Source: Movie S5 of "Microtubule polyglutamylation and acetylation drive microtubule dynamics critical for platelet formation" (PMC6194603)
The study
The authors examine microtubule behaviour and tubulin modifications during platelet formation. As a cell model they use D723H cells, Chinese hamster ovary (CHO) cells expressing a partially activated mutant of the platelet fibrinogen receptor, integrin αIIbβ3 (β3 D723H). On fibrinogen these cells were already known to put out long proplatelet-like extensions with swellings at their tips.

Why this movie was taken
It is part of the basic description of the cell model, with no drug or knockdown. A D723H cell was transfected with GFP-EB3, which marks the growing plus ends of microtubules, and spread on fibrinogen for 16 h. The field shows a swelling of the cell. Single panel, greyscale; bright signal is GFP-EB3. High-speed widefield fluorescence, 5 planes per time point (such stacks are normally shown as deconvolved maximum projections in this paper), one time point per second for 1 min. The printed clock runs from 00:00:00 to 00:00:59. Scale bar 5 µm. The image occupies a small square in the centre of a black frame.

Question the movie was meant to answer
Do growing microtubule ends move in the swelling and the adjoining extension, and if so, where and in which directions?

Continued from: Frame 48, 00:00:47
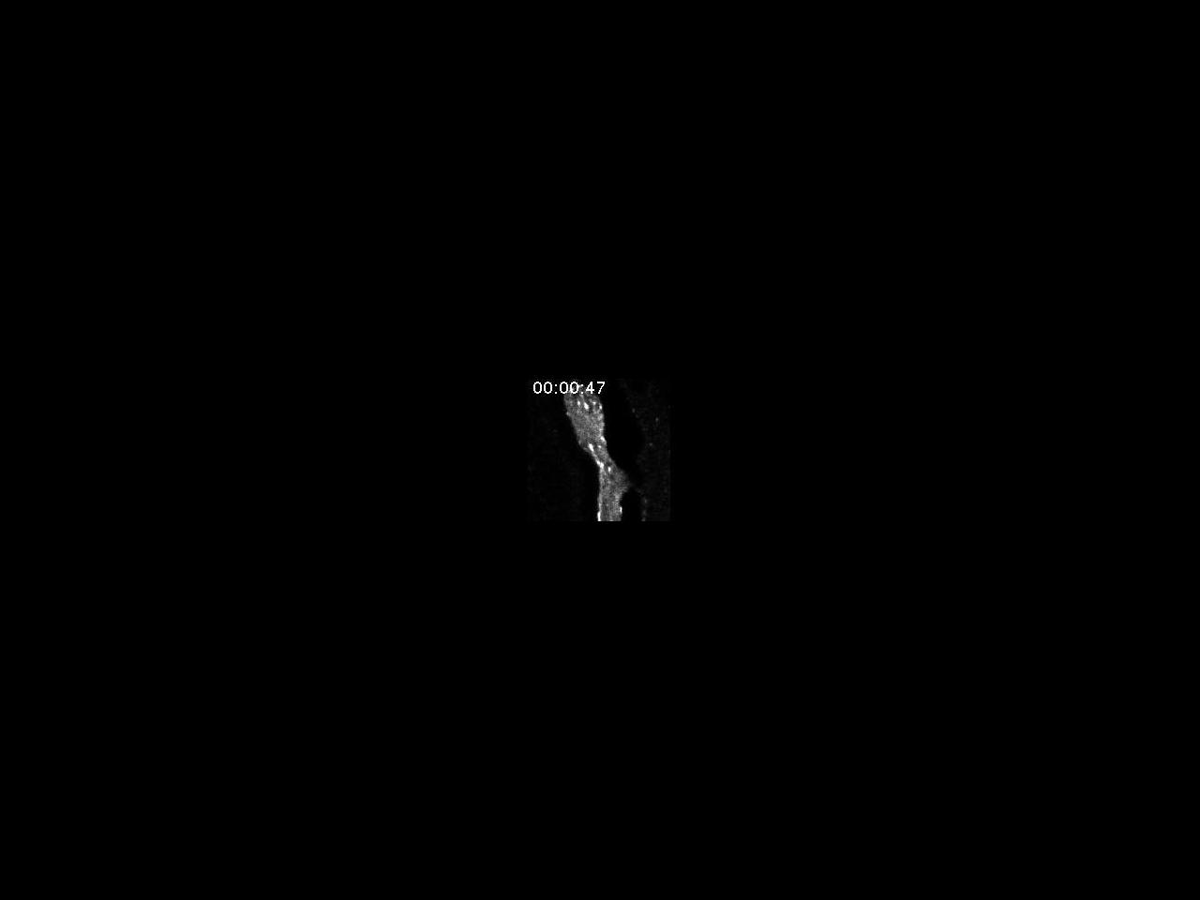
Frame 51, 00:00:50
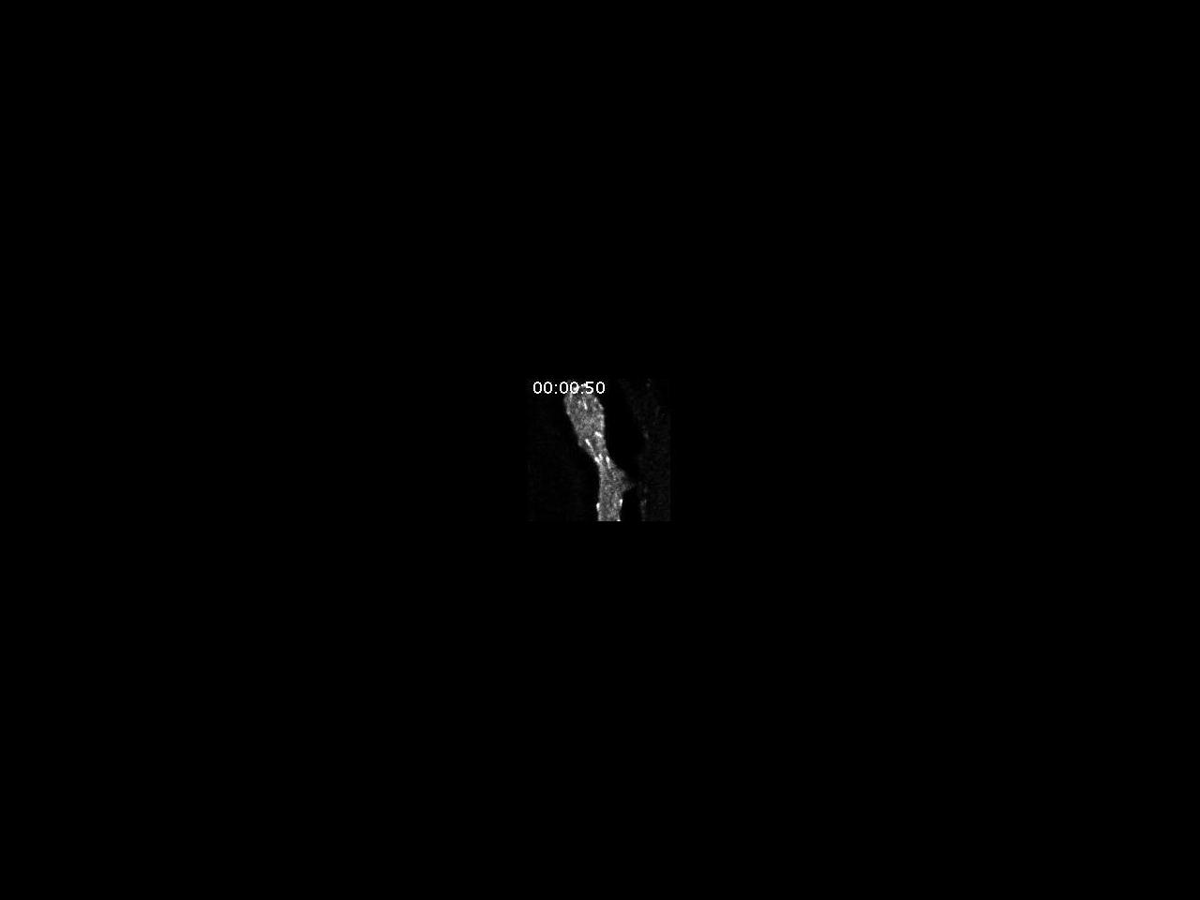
Growing ends still enter the swelling, but one now leaves the cortex. The comet on the margin beside the neck shifts about 0.4 µm inward and forward, swinging from lengthwise to nearly crosswise. Its microtubule probably bends or glances off the edge as the swelling widens. The margin therefore guides ends without reliably holding them, as a stable marginal coil would require.

Inflow remains at about 0.15–0.25 µm/s. The bright neck signal resolves into two ends side by side, again showing a shared path, and the comet across from them lengthens as it advances. On the lower shaft's edge, an end and its bump travel together for nearly 0.6 µm.

At the far end, the neckward comet gains 0.1–0.2 µm in two seconds, then thins and its tip signal recedes, consistent with stalling, the onset of shrinkage or defocus. Ends nearer both margins creep tipward and dim. EB3 also lights up crosswise on the outermost edge of the tip, perhaps an end following or pressing on it; the clock print hides its course.

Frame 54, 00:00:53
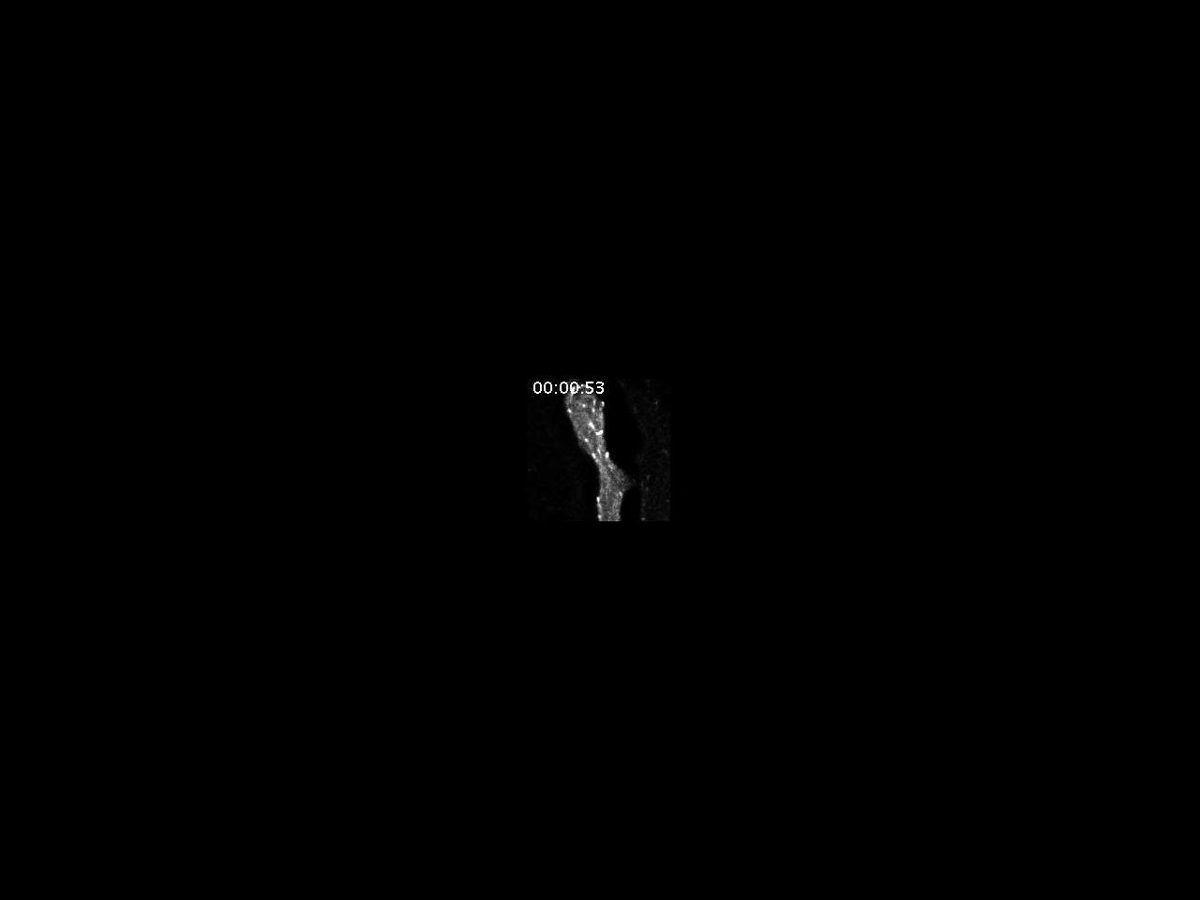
The end that left the cortex now grows on through the swelling's interior, while a second end takes up the crosswise position behind it. The first can be followed second by second from the margin, so its departure was real; it continues obliquely away from the neck, gaining about 0.9 µm in three seconds. The second brightens at its tail, so the two briefly form an L before they separate. It stays crosswise and reaches the side margin, perhaps bent or pressing on the cortex.

Nearby ends stall. The long comet beyond the neck keeps its tip almost in place while its tail disappears, as expected when growth stops and the older lattice loses EB3. At the far end, the formerly neckward signal is now a compact spot with no further neckward progress, so that run has ended or gone out of focus.

At the margin near the tip, an end and a small bump briefly travel tipward together, again fitting membrane deformation by growth. Shaft-edge ends still advance at about 0.15 µm/s, with another entering at the field edge. No end visibly rounds the tip.

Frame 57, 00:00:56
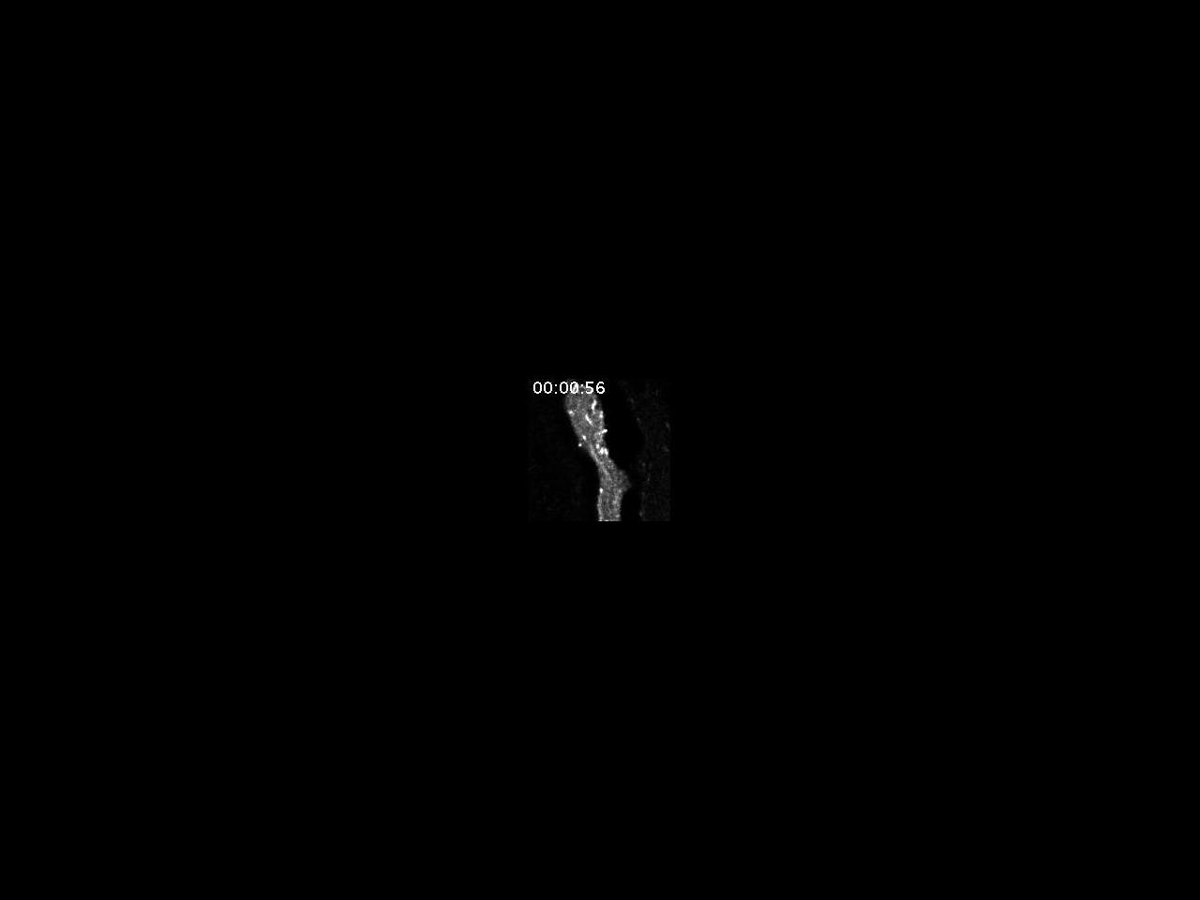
One of the swelling's plus ends now pushes outward instead of following the margin. The crosswise end at the side margin keeps its bright EB3 cap, which projects about 0.2 µm beyond the edge as the signal behind it fades. An end that keeps growing against the membrane would look like this, although nothing here reports force and an outward bulge could also carry the end with it. On the facing margin an EB3 spot appears in a small protrusion, but its origin and direction are unclear.

The partner end continues obliquely through the interior at nearly 0.2 µm/s with a long tail, as expected for uninterrupted growth. Inflow persists: the bright neck-edge signal opens into two neighbouring ends and a third advances beside them. In the shaft, an edge comet dims and reappears about 0.6 µm nearer the neck, probably the same end. The comet on the neck's other edge dims, by pausing, catastrophe or defocus.

Near the tip, two signals merge into a sinuous streak, either one bent microtubule or overlapping ends. No end rounds the tip.

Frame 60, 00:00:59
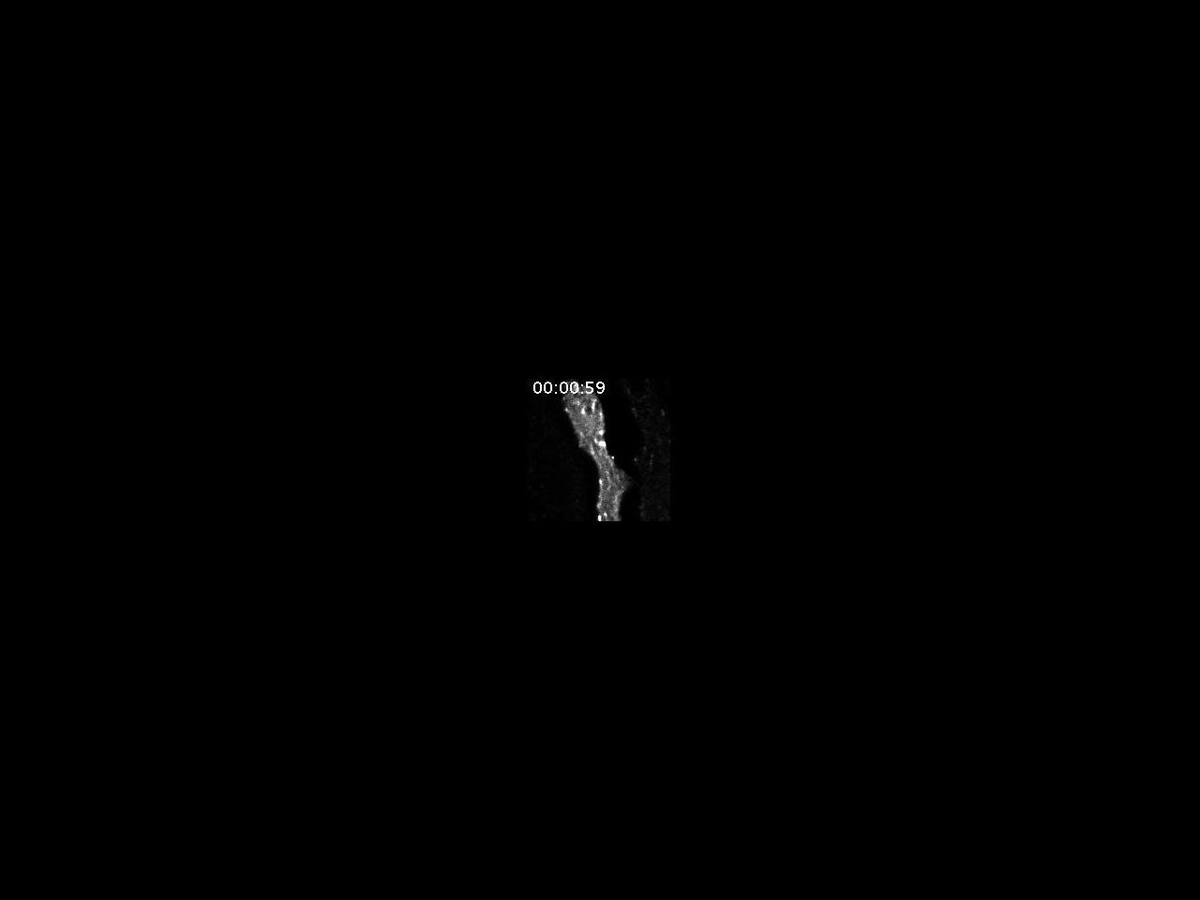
Growing microtubules keep entering the swelling, but the outward push on its side margin fails. The protrusion persists for a second, then collapses, leaving a compact EB3 spot just inside the edge. A cap that survives suggests the end was pushed back, perhaps by membrane tension, rather than depolymerised, though a different end could be lighting up there. The facing protrusion also loses its EB3, while a new EB3-bearing bump appears on the neck's edge. Such pushes are therefore brief.

The neck-edge cluster advances about 0.5 µm as a group and the shaft-edge end about 0.6 µm, while two more ends appear at the field edge. The oblique interior comet slows and loses its long tail, then brightens beside the round dark patch. The sinuous tip streak straightens without advancing.

Over the minute, plus ends grew mostly from shaft to swelling, typically at 0.15–0.3 µm/s, with a few growing neckward inside the swelling. That supports mixed polarity there. One EB3 signal seemed to bend along the tip early on, but no end was followed all the way round, so a marginal coil remains unproven.

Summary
The CHO extension carries many dynamic microtubules, and GFP-EB3 marks their plus ends only while they grow. Throughout the minute, ends grew along the shaft, through the neck and into the swelling, mostly at 0.15–0.3 µm/s with one brief run near 0.5 µm/s, speeds that polymerisation alone can explain. Several followed the same paths: on the oblique edge a rear end repeatedly reached its leader's former position (1–14 s), and ends crowded along one neck edge before fanning out inside (23–29 s). In the swelling, some followed the curved margin (10–17 s), one left it for the interior (47–53 s), and others slowed, stalled or lost EB3, by pausing, catastrophe or leaving focus. Two ends clearly grew neckward (31–44 s toward the side margin, 42–49 s in the interior). Ends at the cortex sometimes travelled with small membrane bumps (22–32 and 43–51 s), and one outward protrusion collapsed by 59 s. The swelling thus kept receiving growing ends after 16 h of spreading. Its visible part did not change in size; the tip itself lies under the printed clock and could have shifted by a few tenths of a micrometre.

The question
Yes, growing ends move in both regions, in the interior and along the margins; the movie shows this clearly from 1 s onward. In the shaft and neck, about a dozen traceable ends grow toward the swelling; the only one going the other way leaves the field in the first two seconds. In the swelling most grow tipward, but some grow neckward (31–44 and 42–49 s), which supports mixed polarity there. Microtubules that are not growing are invisible, so shaft polarity is known only for growing ends. The movie only partly answers how ends circulate: some follow the margin, and one EB3 signal seems to bend along the tip (15–19 s), but none was followed all the way round, and overlapping signals in a probable projection could mimic turns. A marginal coil is therefore not proven here, although curved peripheral microtubule bundles and loops are visible in another D723H swelling labelled with SiR-tubulin (Movie S4), and a ring at extension tips is reported for these cells (PMC7589885). In resting platelets the marginal band is also thought to contain dynamic microtubules growing in both directions (PMC6678703).

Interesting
1. Membrane bumps about 0.2 µm high travel with EB3 comets along the margin (22–32 s over about 1.7 µm; 43–51 s). Growing ends may push the membrane, or ends may enter existing bumps. High confidence in the association, low in the cause. Test: image a membrane dye with EB3, then add low-dose nocodazole or perturb actin.

2. Successive ends reuse tracks (1–14, 23–29 s). New microtubules may grow along bundles, which would concentrate delivery into the swelling. Moderate confidence; the narrow neck alone could align separate ends. Test: label the whole lattice alongside EB3 and use super-resolution imaging.

3. Neckward growth starts inside the swelling (31 and 42 s), and one earlier signal seems to bend at the tip (15–19 s). Microtubules could nucleate or be rescued there, or loop round partly unseen. Reversed growth is fairly secure, its origin unknown. Test: fast volumetric imaging of EB3 with tubulin with the tip uncovered, γ-tubulin localisation, and regrowth after local depolymerisation.

